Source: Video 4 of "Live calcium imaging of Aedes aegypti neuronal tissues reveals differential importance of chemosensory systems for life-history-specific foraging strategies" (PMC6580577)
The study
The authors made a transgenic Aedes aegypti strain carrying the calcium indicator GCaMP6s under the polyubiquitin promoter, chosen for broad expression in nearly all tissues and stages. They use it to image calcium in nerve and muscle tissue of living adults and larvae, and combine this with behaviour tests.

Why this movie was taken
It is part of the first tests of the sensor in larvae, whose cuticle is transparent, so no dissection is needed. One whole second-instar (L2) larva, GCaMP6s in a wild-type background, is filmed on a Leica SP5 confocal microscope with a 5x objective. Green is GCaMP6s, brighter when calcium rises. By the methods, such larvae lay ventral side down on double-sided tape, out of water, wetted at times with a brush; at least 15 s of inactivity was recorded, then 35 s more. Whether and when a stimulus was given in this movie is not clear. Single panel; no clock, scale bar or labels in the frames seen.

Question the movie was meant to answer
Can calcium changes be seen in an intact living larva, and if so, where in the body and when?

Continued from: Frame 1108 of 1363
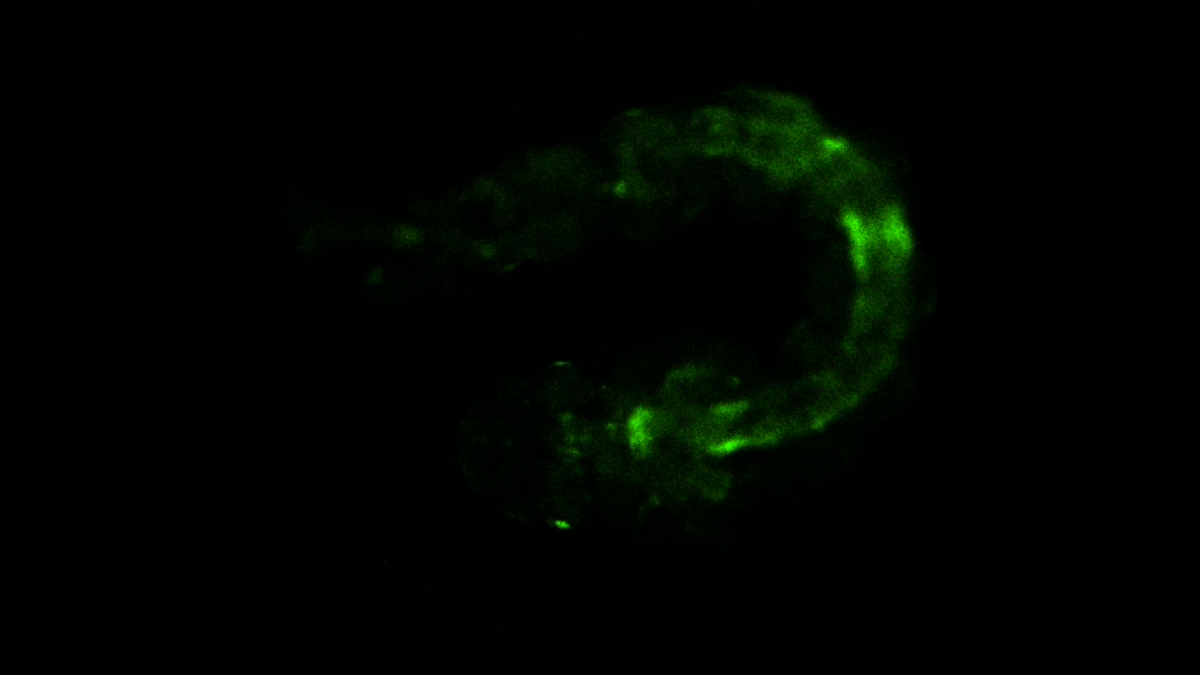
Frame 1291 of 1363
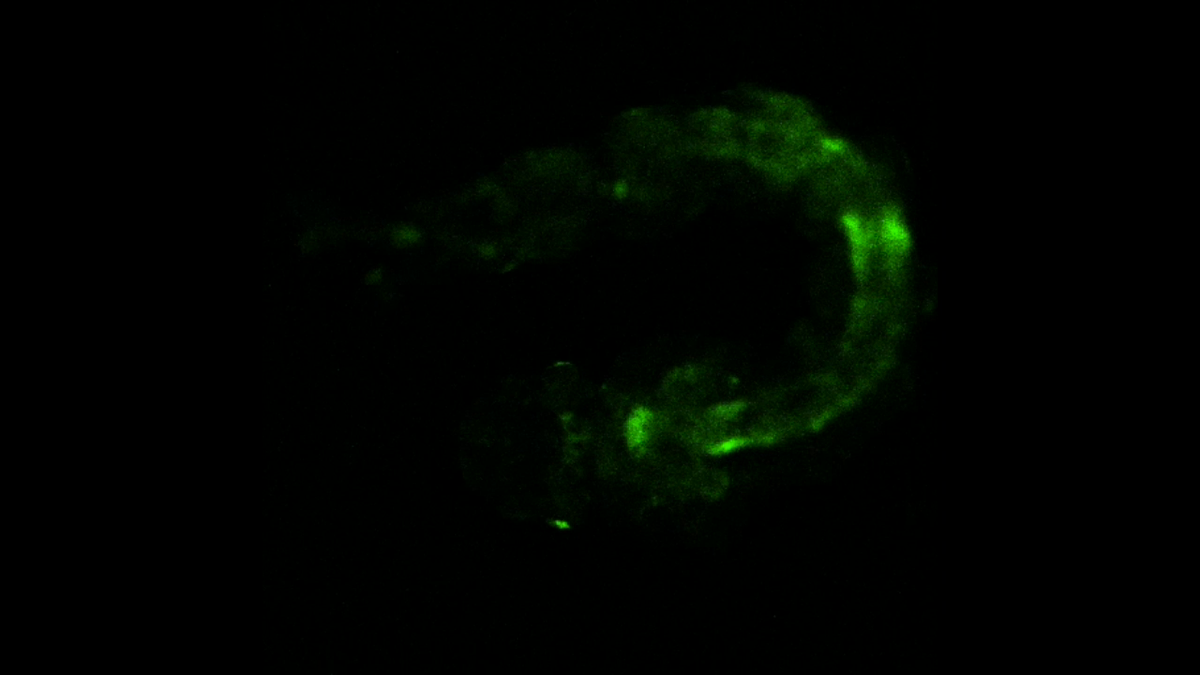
The larva is at rest again, with local mid-abdominal and head-midline activity fading out and no new contraction over this long interval. The inner-margin streak has merged into the surrounding glow, and the transverse band further tailward sinks image by image to nearly its resting level. The midline cluster in the head, about a quarter above rest at the start, returns to baseline over the same period. This gradual loss, with little displacement, fits gut wall and a few head fibres finishing relaxation and calcium clearance, although slow focal drift could contribute. General bleaching is unlikely, because the whole-larva signal stays level.

The small spot at the band's inner end stays more than three times brighter than at rest while the band fades, so stably bright tissue that moved into view now explains it better than residual calcium. The faint spot between head and thorax brightens briefly, then disappears, probably through small internal shifts. The front-thoracic limb loses a little of its gain, and the thoracic strips, mid-abdominal patches and C-bend hold. The body-wide calcium rise therefore remains a single episode. Nothing in this movie shows whether it was spontaneous or evoked.

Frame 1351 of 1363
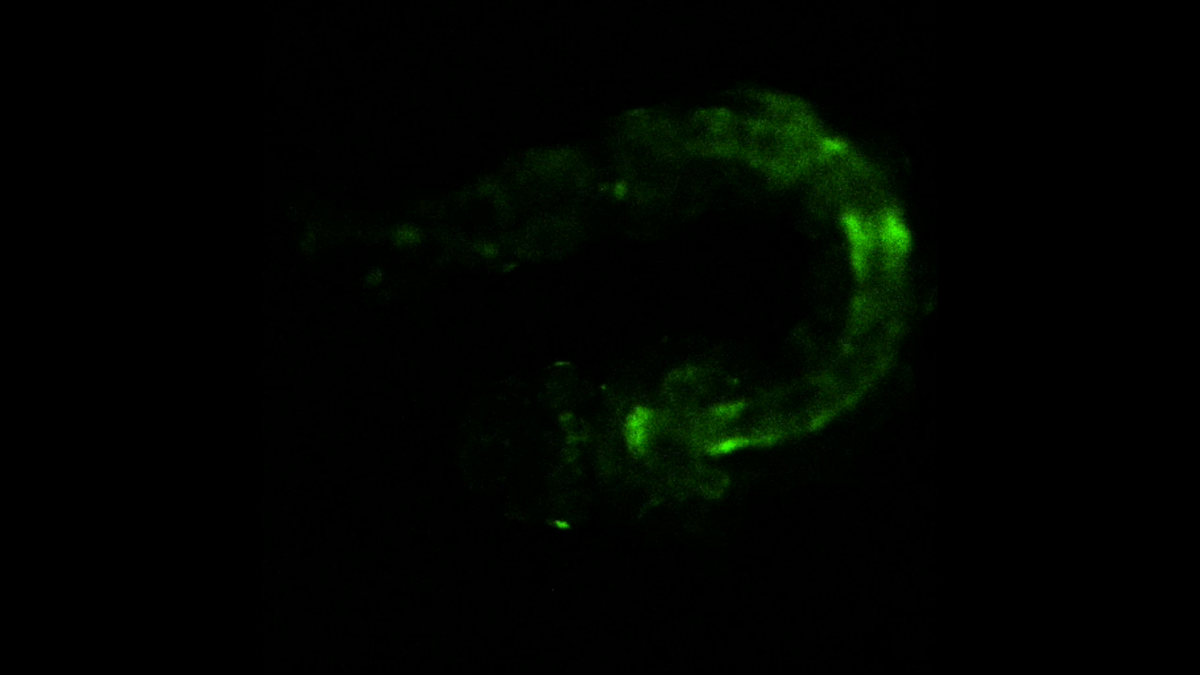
The larva stays at rest to the end of the sampled record, with no new contraction or calcium rise in trunk, gut or head. GCaMP6s in the front-thoracic limb, thoracic strips, mid-abdominal patches and compact spot keeps its shape and brightness to within flicker. The mid-abdominal bands where local activity faded earlier do not brighten again, and the C-bend holds.

This stable endpoint supports reading the lasting bright patches as strong expression, thick tissue or sustained resting calcium. It also argues against much bleaching over this interval. For the movie's question, the sampled frames do show a reversible, body-wide calcium rise in an intact larva, probably in head and longitudinal body-wall muscle, because some fibres brightened and later dimmed almost in place. The later mid-abdominal event remains less certain, since tissue movement could explain much of it. Quiet neurons cannot be inferred at this magnification.

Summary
In insect larvae, motor neurons depolarise muscle, calcium rises, fibres shorten, and pumps then restore rest. GCaMP6s should report that cycle through the transparent cuticle. This larva rested through frame 427, its total signal steady to a fraction of a percent. The head midline brightened at 451, then head bundles and the outer thoracic flank at 475, long abdominal bands on both sides at 499, and inner thoracic and front-abdominal blocks at 523–544, probably head and longitudinal body-wall muscle. Whole-larva signal peaked about 60% above rest at 523–544, with head bundles about five to six times rest. Decline began at 568, was roughly exponential with a time constant of about 3.6 images, and left the larva within about 2% of rest by 826; the C-bend barely changed throughout. A smaller event in the abdomen, perhaps gut contraction, ran from about 898 to 1108, joined at 967 by a quarter rise in the head midline, and both had faded by 1291. At 1351 total signal was within about 4% of frame 1, with a few local differences. The file holds 59 images, each shown for about 23 frames; with no clock, real durations are unknown.

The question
Yes, with limits. A calcium rise is visible in an intact larva: in the abdomen and head, signal rose with little matching loss nearby, then fell smoothly almost in place, which movement alone cannot easily produce. The source is probably muscle, judged from shape and position. The later abdominal event is less certain, because tissue shifted too. One focal plane, no calcium-insensitive reference and one image per 23 frames prevent separating every rise from motion or ordering muscles closely. Neuronal activity was not resolved. The movie shows no stimulus. The paper's movie of another larva's head begins its own rise at nearly the same point in the file (frame 454, against 451 here), so a stimulus at a set time is a reasonable guess, though similar trimming or chance could also explain it.

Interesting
1. Activity began in the head and outer thorax, then covered both sides of the abdomen with little bending (475–523). Co-activation might stiffen the trunk, or the tape might block shortening. Confidence: high for widespread activity, moderate for head-first order, low for function. Test: image free and taped larvae faster, with a red calcium-insensitive reference, while recording motor nerves and timing any touch.

2. The second front-thoracic limb, outer thoracic strip and mid-abdominal patches stayed bright throughout, changing by about a fifth at most. They may be gut regions or other tissue with strong expression, thickness or high resting calcium. Confidence: high for persistence, low for identity. Test: dissect and stain muscle and gut, and compare with GFP driven by the same promoter.

3. A transverse band in the rear half of the abdomen doubled its signal from the outer side inward (967–991) while trunk muscle stayed quiet, as the head midline brightened too. Gut, perhaps near the pylorus, might contract independently of body-wall muscle and in step with the pharynx. Confidence: moderate for the local change, low for the cause, since folding or focus could explain it. Test: take fast z-stacks of dye-fed larvae, and repeat in isolated gut.

